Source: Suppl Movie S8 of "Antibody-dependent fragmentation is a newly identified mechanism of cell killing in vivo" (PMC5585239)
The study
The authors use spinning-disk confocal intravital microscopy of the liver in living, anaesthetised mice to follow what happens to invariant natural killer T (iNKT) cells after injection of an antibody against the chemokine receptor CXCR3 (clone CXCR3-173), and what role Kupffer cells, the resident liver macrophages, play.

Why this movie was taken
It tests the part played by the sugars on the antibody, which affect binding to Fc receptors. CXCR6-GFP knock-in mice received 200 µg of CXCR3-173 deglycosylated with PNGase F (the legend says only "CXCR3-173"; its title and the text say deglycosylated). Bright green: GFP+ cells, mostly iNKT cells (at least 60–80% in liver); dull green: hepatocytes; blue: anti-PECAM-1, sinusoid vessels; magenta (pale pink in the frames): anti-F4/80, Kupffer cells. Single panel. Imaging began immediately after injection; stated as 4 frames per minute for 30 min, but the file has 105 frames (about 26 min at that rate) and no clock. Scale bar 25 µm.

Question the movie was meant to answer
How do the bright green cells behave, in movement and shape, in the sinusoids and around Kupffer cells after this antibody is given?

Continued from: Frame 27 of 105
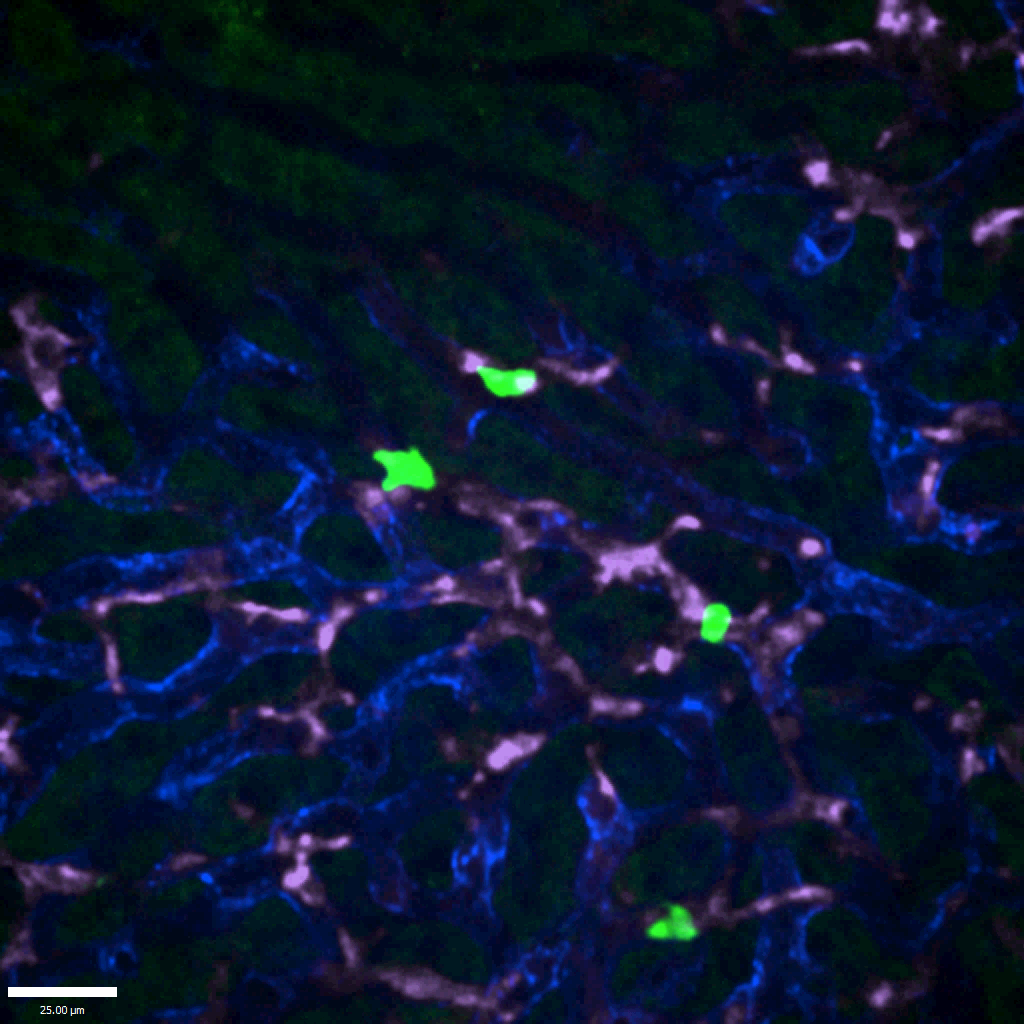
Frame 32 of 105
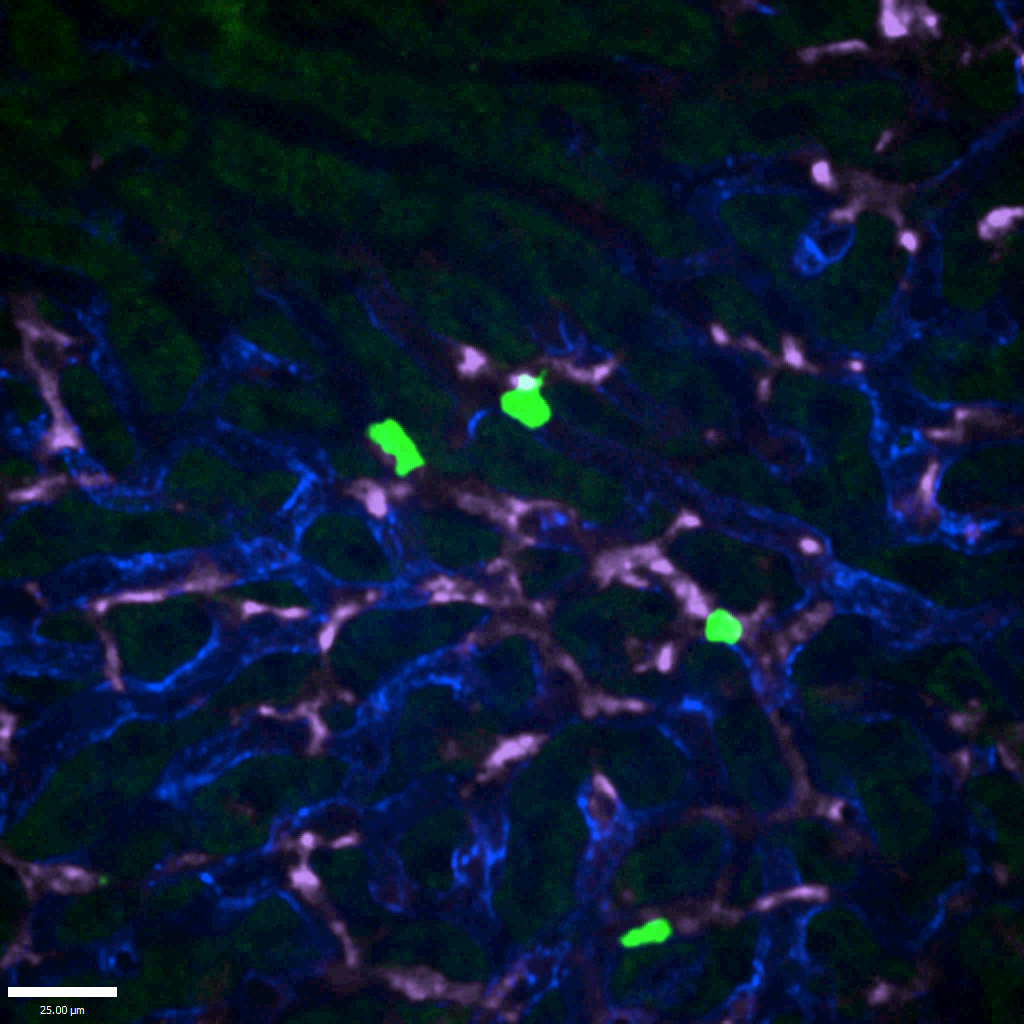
At nearly eight minutes, three GFP+ cells are still choosing routes and reversing, and Kupffer contact is not holding them. The star-shaped cell resolves into a two-ended bar: one end reaches toward a Kupffer cell arm for about 45 s, then that lobe is drawn in and the body gathers at the opposite end. It nets only about 5 µm despite vigorous shape change, as expected if two actin-driven fronts compete and myosin retracts the loser.

The upper cell turns sharply at the bright F4/80 spot. A new lobe swells on the far side and most of the body follows, about 7 µm, leaving a thin tail toward the macrophage. The spot stays put, so it probably belongs to the Kupffer cell and was not picked up.

The lowest cell stalls about 30 s more, then elongates and moves roughly 6 µm away from its arm, supporting repolarisation.

The central cell briefly pushes out a blunt base away from the macrophage and creeps about 2 µm, still touching it. It is active, so any tether is loose.

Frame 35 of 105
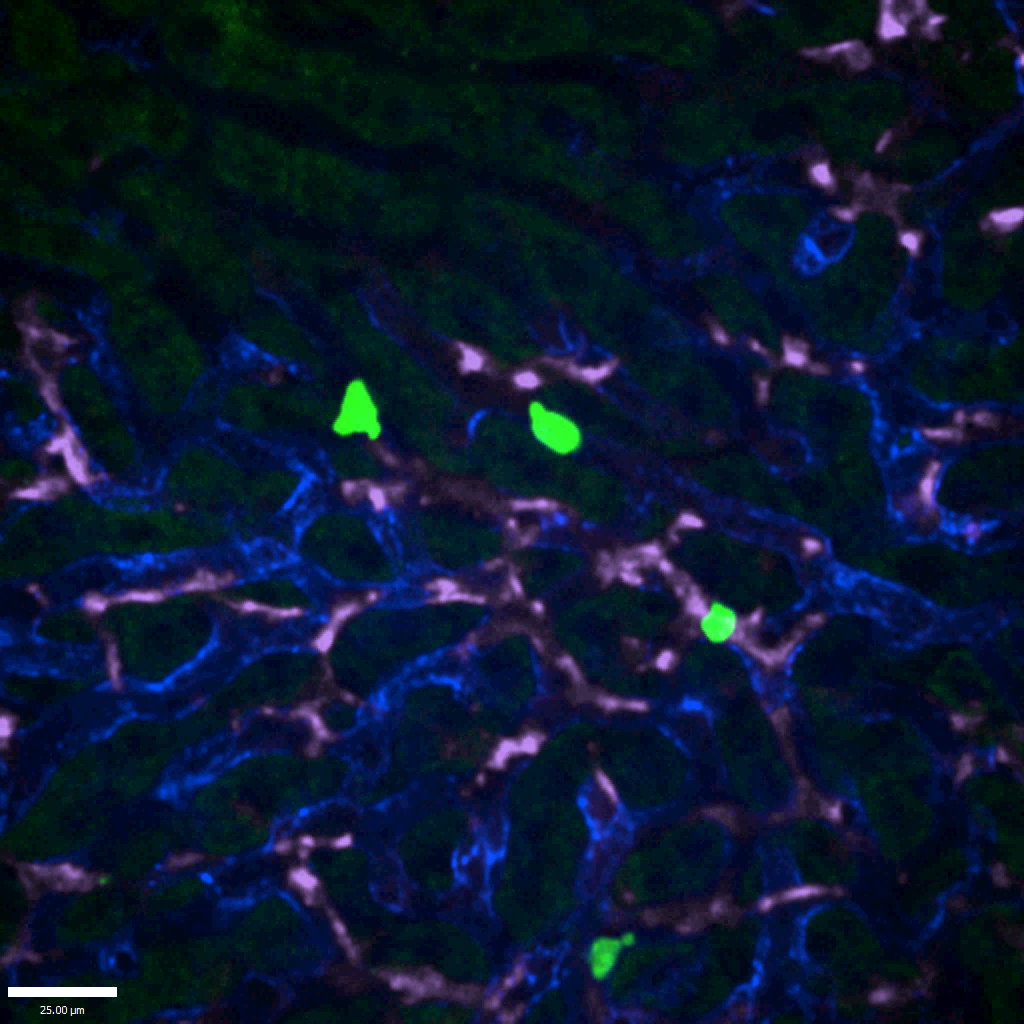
About eight and a half minutes after injection, the GFP+ cells that had touched Kupffer cells are moving away from them, so any adhesion there is brief. The upper cell finishes its escape: its thin tail is already drawn in after 15 s, its body turns oblong, and it slides about 8 µm along the sinusoid with a small knob behind. The F4/80 spot stays behind with the macrophage, confirming it was not taken up.

The two-ended cell now keeps one front, crawling about 12 µm in 45 s at a steady 16 µm/min, its knob trailing toward the Kupffer arm. It ends as a wedge, perhaps steering a new front.

The lowest cell creeps at first, then swings its body about 6 µm round a bend in the last 15 s, leaving a knobbed rear. Its dimmer GFP probably reflects depth.

The central cell moves only about 1 µm, its outline flexing slightly, and now overlaps F4/80 signal on its opposite side too. Contact on both sides could help retain it, or simply leave it little room.

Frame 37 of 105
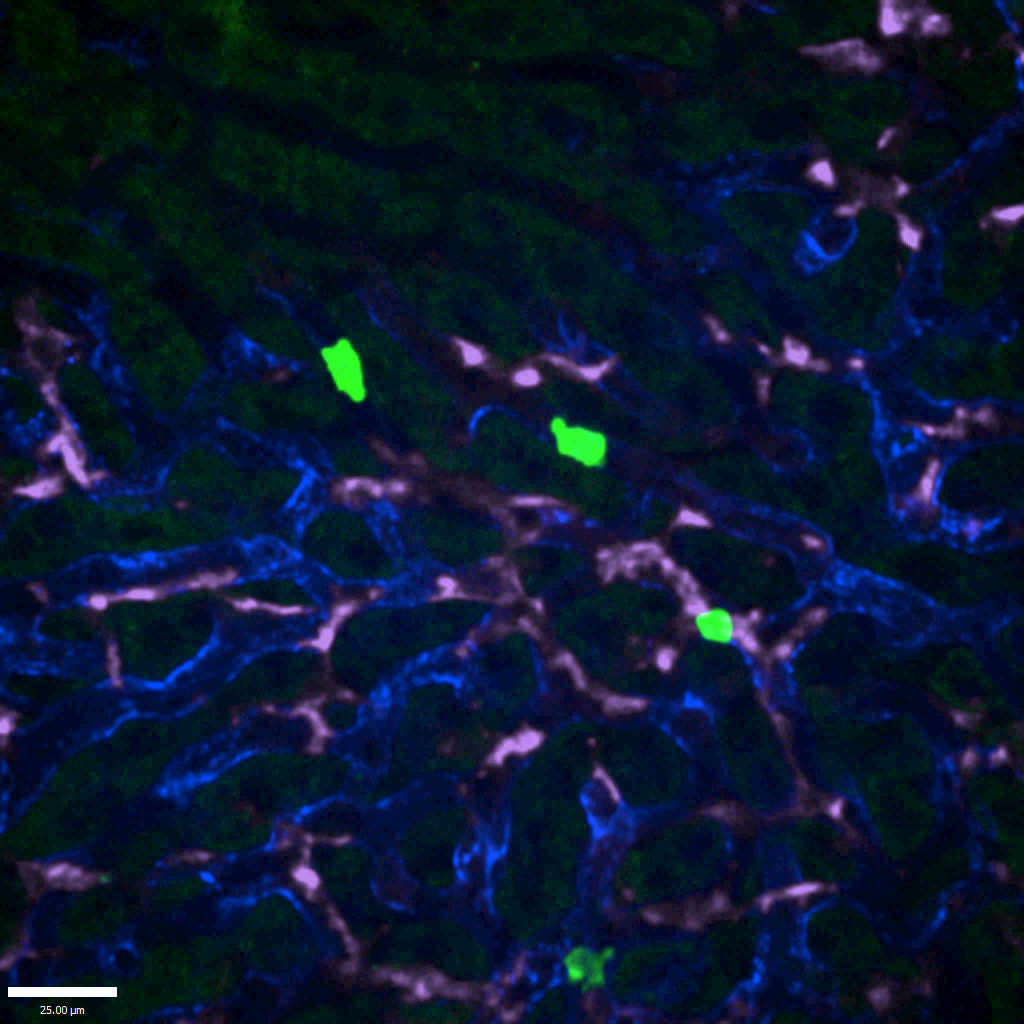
At nine minutes, GFP+ cells that left Kupffer cells are keeping their direction, so those contacts have left no obvious migratory defect. The wedge-shaped cell draws in its side corner within 15 s and becomes a bar, continuing away from the Kupffer arm. It covers about 10 µm in 30 s in two even steps, near 20 µm/min. The wedge was therefore only a slight steering adjustment, probably one actin-driven front dominating while myosin gathered the rear.

The upper cell advances about 6 µm along its sinusoid, blunt front first, with the same small knob behind. This stable front-rear axis supports the knob being a uropod.

The lowest cell instead trades its elongated form for a broad, many-pointed one, yet its centre still moves about 6 µm. Its patchy GFP could be out-of-focus lobes, and earlier such spreading preceded a new direction.

The central cell becomes more angular but shifts only about 1 µm, within the small focal change seen in neighbouring F4/80 outlines. It remains in contact with the Kupffer cell, with retention unresolved.

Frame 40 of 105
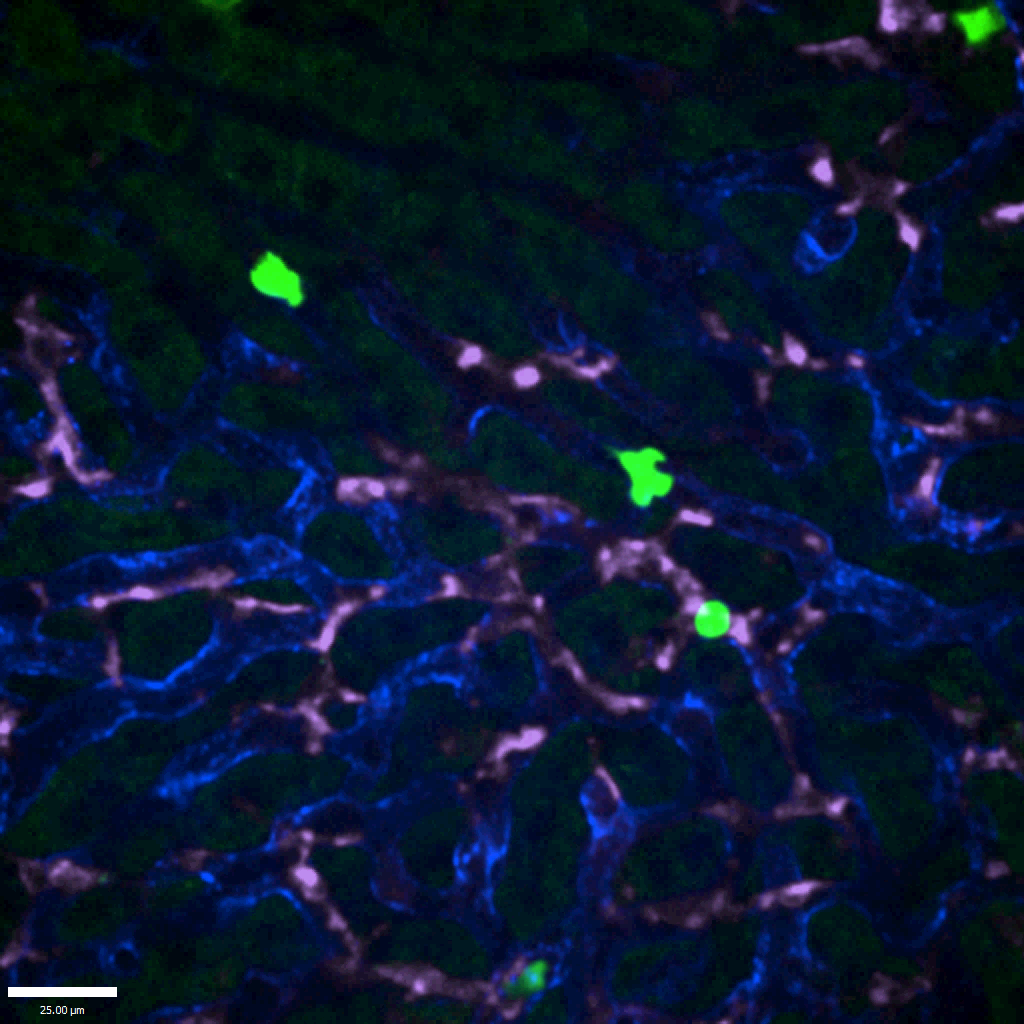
The GFP+ cells are still patrolling at about nine and a half to ten minutes, and the central cell has rounded up again. The cell that left its Kupffer arm keeps a blunt front and a trailing knob that sharpens like a uropod. It covers 3–4 µm in each of the first two steps, then about 19 µm in the last. In that step the upper cell also leaps about 10 µm and the lowest about 7 µm, in different directions, and a new star-shaped GFP+ cell appears beside an upper Kupffer cell. A shared burst is unlikely. At the cells' usual pace roughly half a minute to a minute is probably missing here, and the hepatocytes also change pattern, so the focus moved as well. I would not calculate a speed.

The upper cell goes from a tapered, single-fronted form to several lobes, probably reopening competing actin fronts. The lowest cell lengthens, then becomes compact and partly dim, probably from the change of depth. The F4/80 picture is unchanged across the gap and must predate it, so Kupffer contacts in this last frame cannot be judged.

The central cell briefly points outward, then becomes smoothly spherical, shifting under 2 µm. Retention gains support, but its rounding has reversed before, so damage is unproven.

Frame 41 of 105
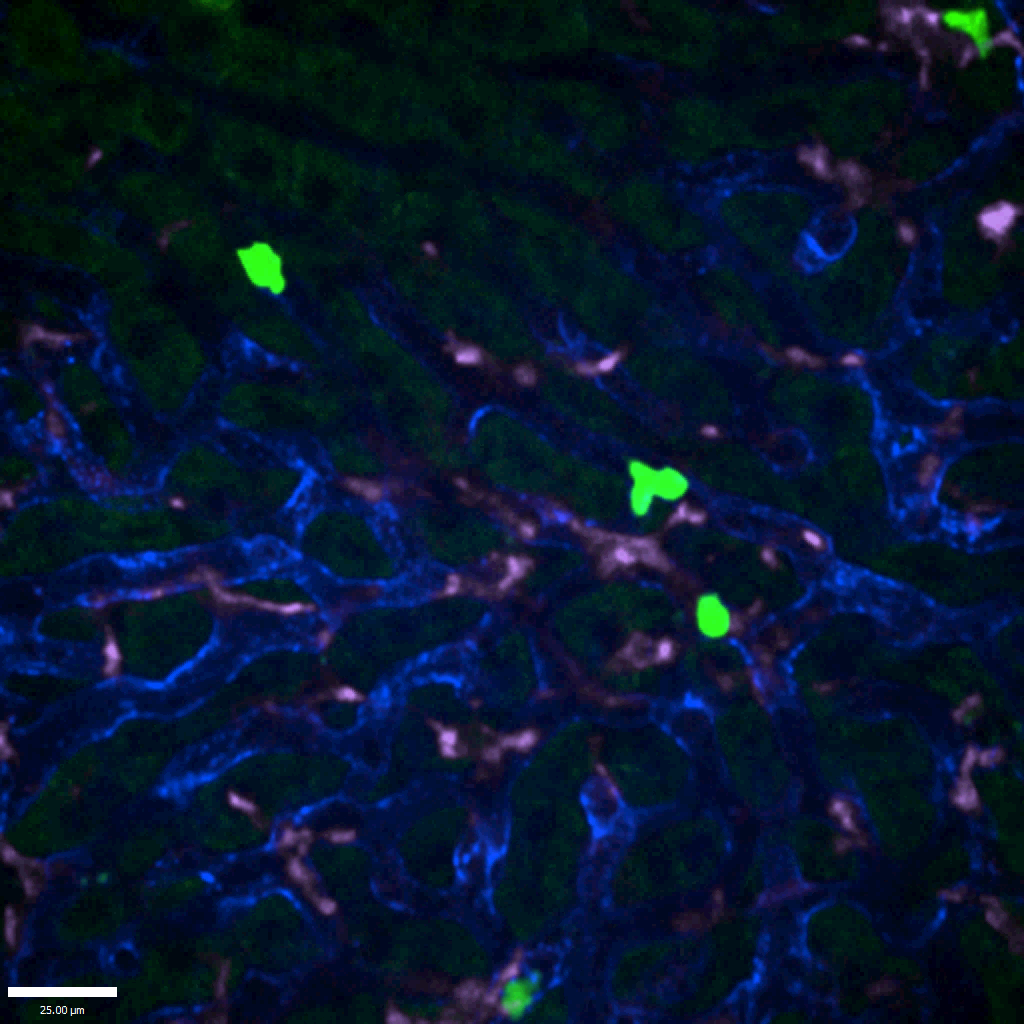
At about ten minutes the GFP+ cells keep crawling at their usual pace, so the previous leap was not a lasting burst. The cell that left its Kupffer arm advances about 4–5 µm in one step, its small knob still trailing as a uropod would. The upper cell withdraws its thin rear point and deepens the cleft between two lobes, moving about 3 µm. Both lobes persist, so two actin-driven fronts probably still compete. The lowest cell shifts about 6 µm but stays dim and patchy, and the star-shaped newcomer stretches out limbs beside its Kupffer cell.

The central cell turns from a sphere into a slight oval with almost no displacement. Its roundness is again reversible, which argues against fixed damage but not against retention.

F4/80 outlines change across the whole field in one step, too widely for macrophage remodelling. F4/80 is renewed only every second frame, so this is the first view of the Kupffer cells since the gap and shift of focus. PECAM-1 is renewed far more rarely and still shows the earlier plane, so vessels and macrophages do not match in depth here.

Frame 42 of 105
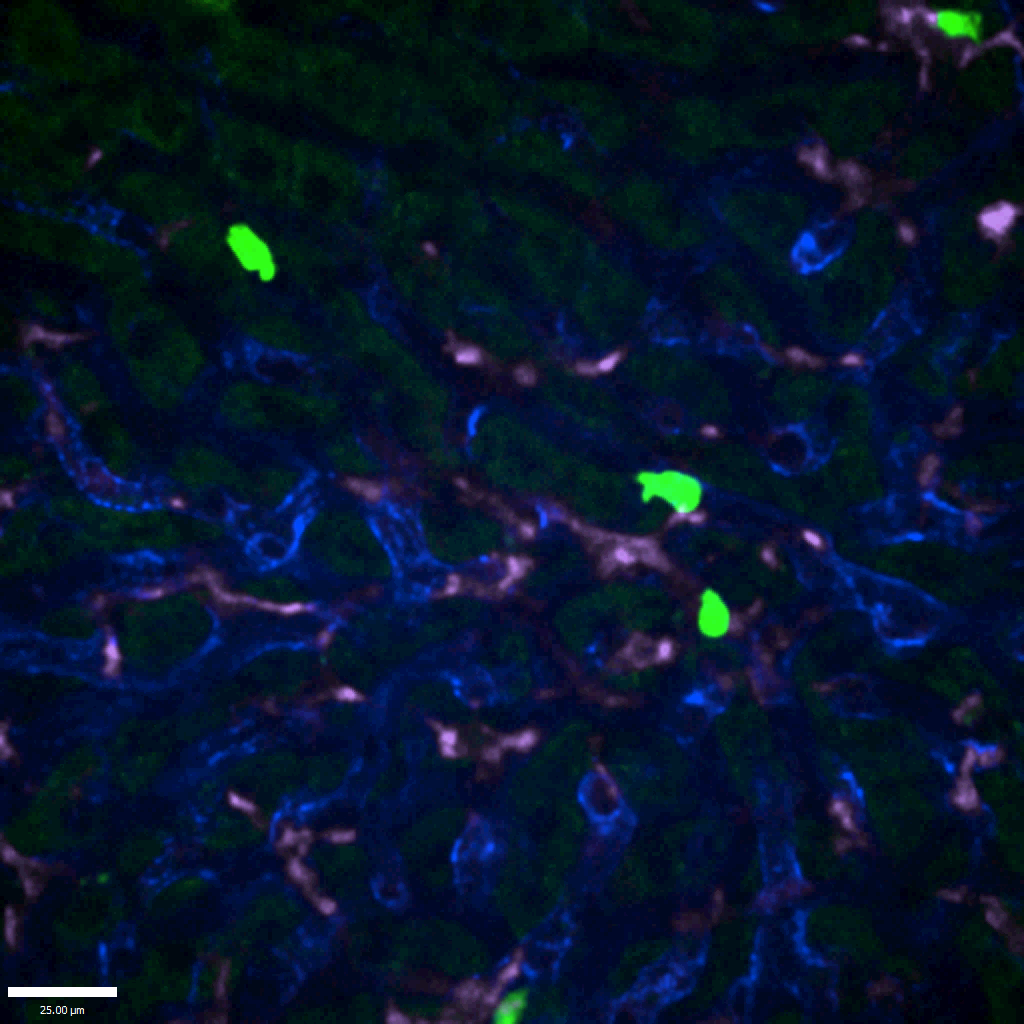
The GFP+ cells keep patrolling, and the upper cell now settles the contest between its two lobes. In one step, the lobe nearer the Kupffer cell arm swells into a blunt front while the other is drawn in, leaving ragged points behind, and the body moves about 4 µm to touch the arm. One actin-driven front has probably won as myosin retracted the rest. The cell that left its Kupffer arm advances a similar distance, its small knob still trailing. The newcomer gathers its limbs into a compact bar against its Kupffer cell, and the lowest cell is partly out of the field.

The central cell stays put but raises a short point, becoming teardrop-shaped: still active, not freed.

PECAM-1 outlines now change across the field while F4/80 holds, because the vessel image has just been renewed at the new depth. The endothelium itself has not remodelled, and vessels, Kupffer cells and GFP+ cells can again be compared in one plane.

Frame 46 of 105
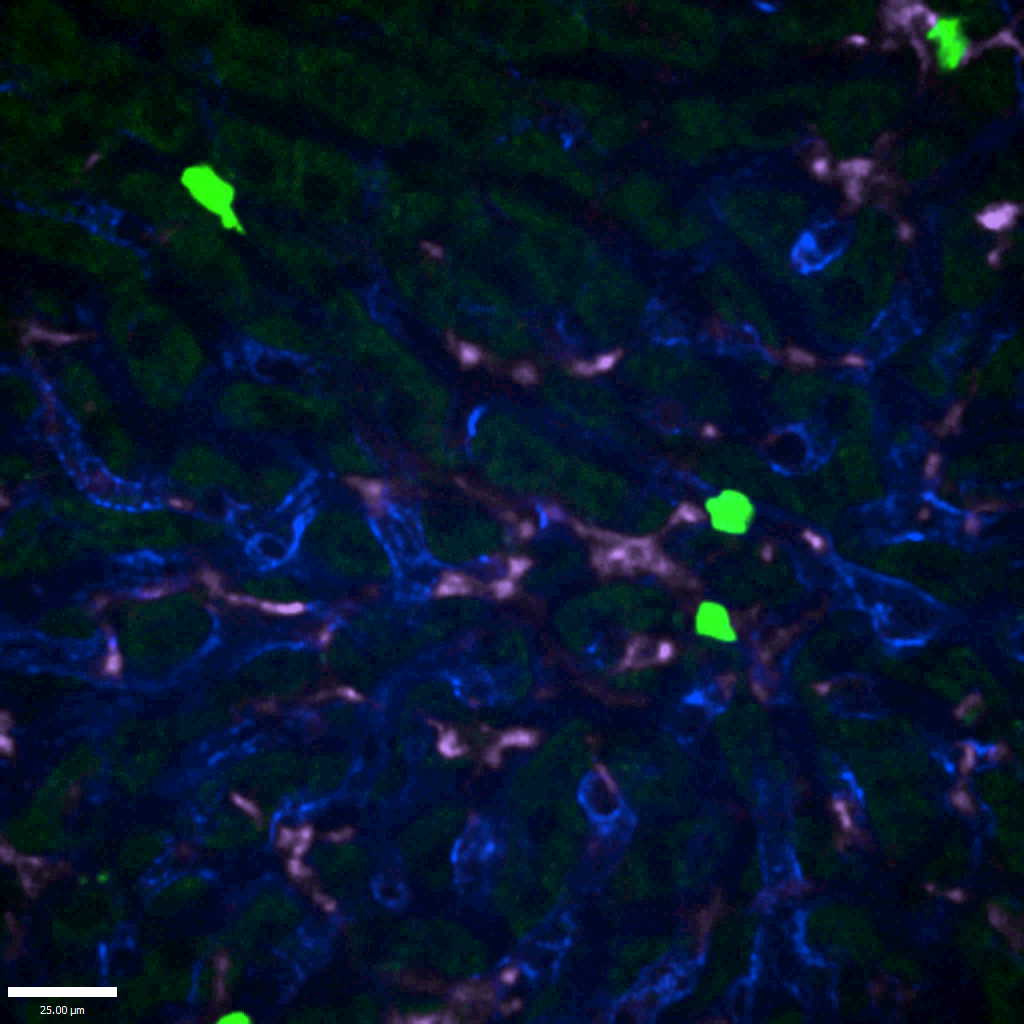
At about eleven minutes, contact with a Kupffer cell still does not stop the GFP+ cells. The upper cell draws in its ragged rear points within about 30 s and slips past the arm tip it had touched, covering about 14 µm in 60 s while the F4/80 signal stays behind. It ends compact and almost round yet keeps moving at about 3 µm per step, so rounding alone does not mean arrest or injury.

The cell far from any Kupffer arm is the most persistent, at about 4 µm per step. Its rear knob narrows into a thin trailing thread, probably a retraction fibre still stuck to the endothelium as myosin pulls the body forward.

The newcomer opens from a bar into a ragged, several-pointed form and moves about 5 µm along its Kupffer cell, suggesting probing.

The central cell loses its point, rounds, then grows a corner on the opposite side, shifting under 2 µm: still retained, still active. The lowest cell has left; another GFP+ cell enters too far away to be the same one.

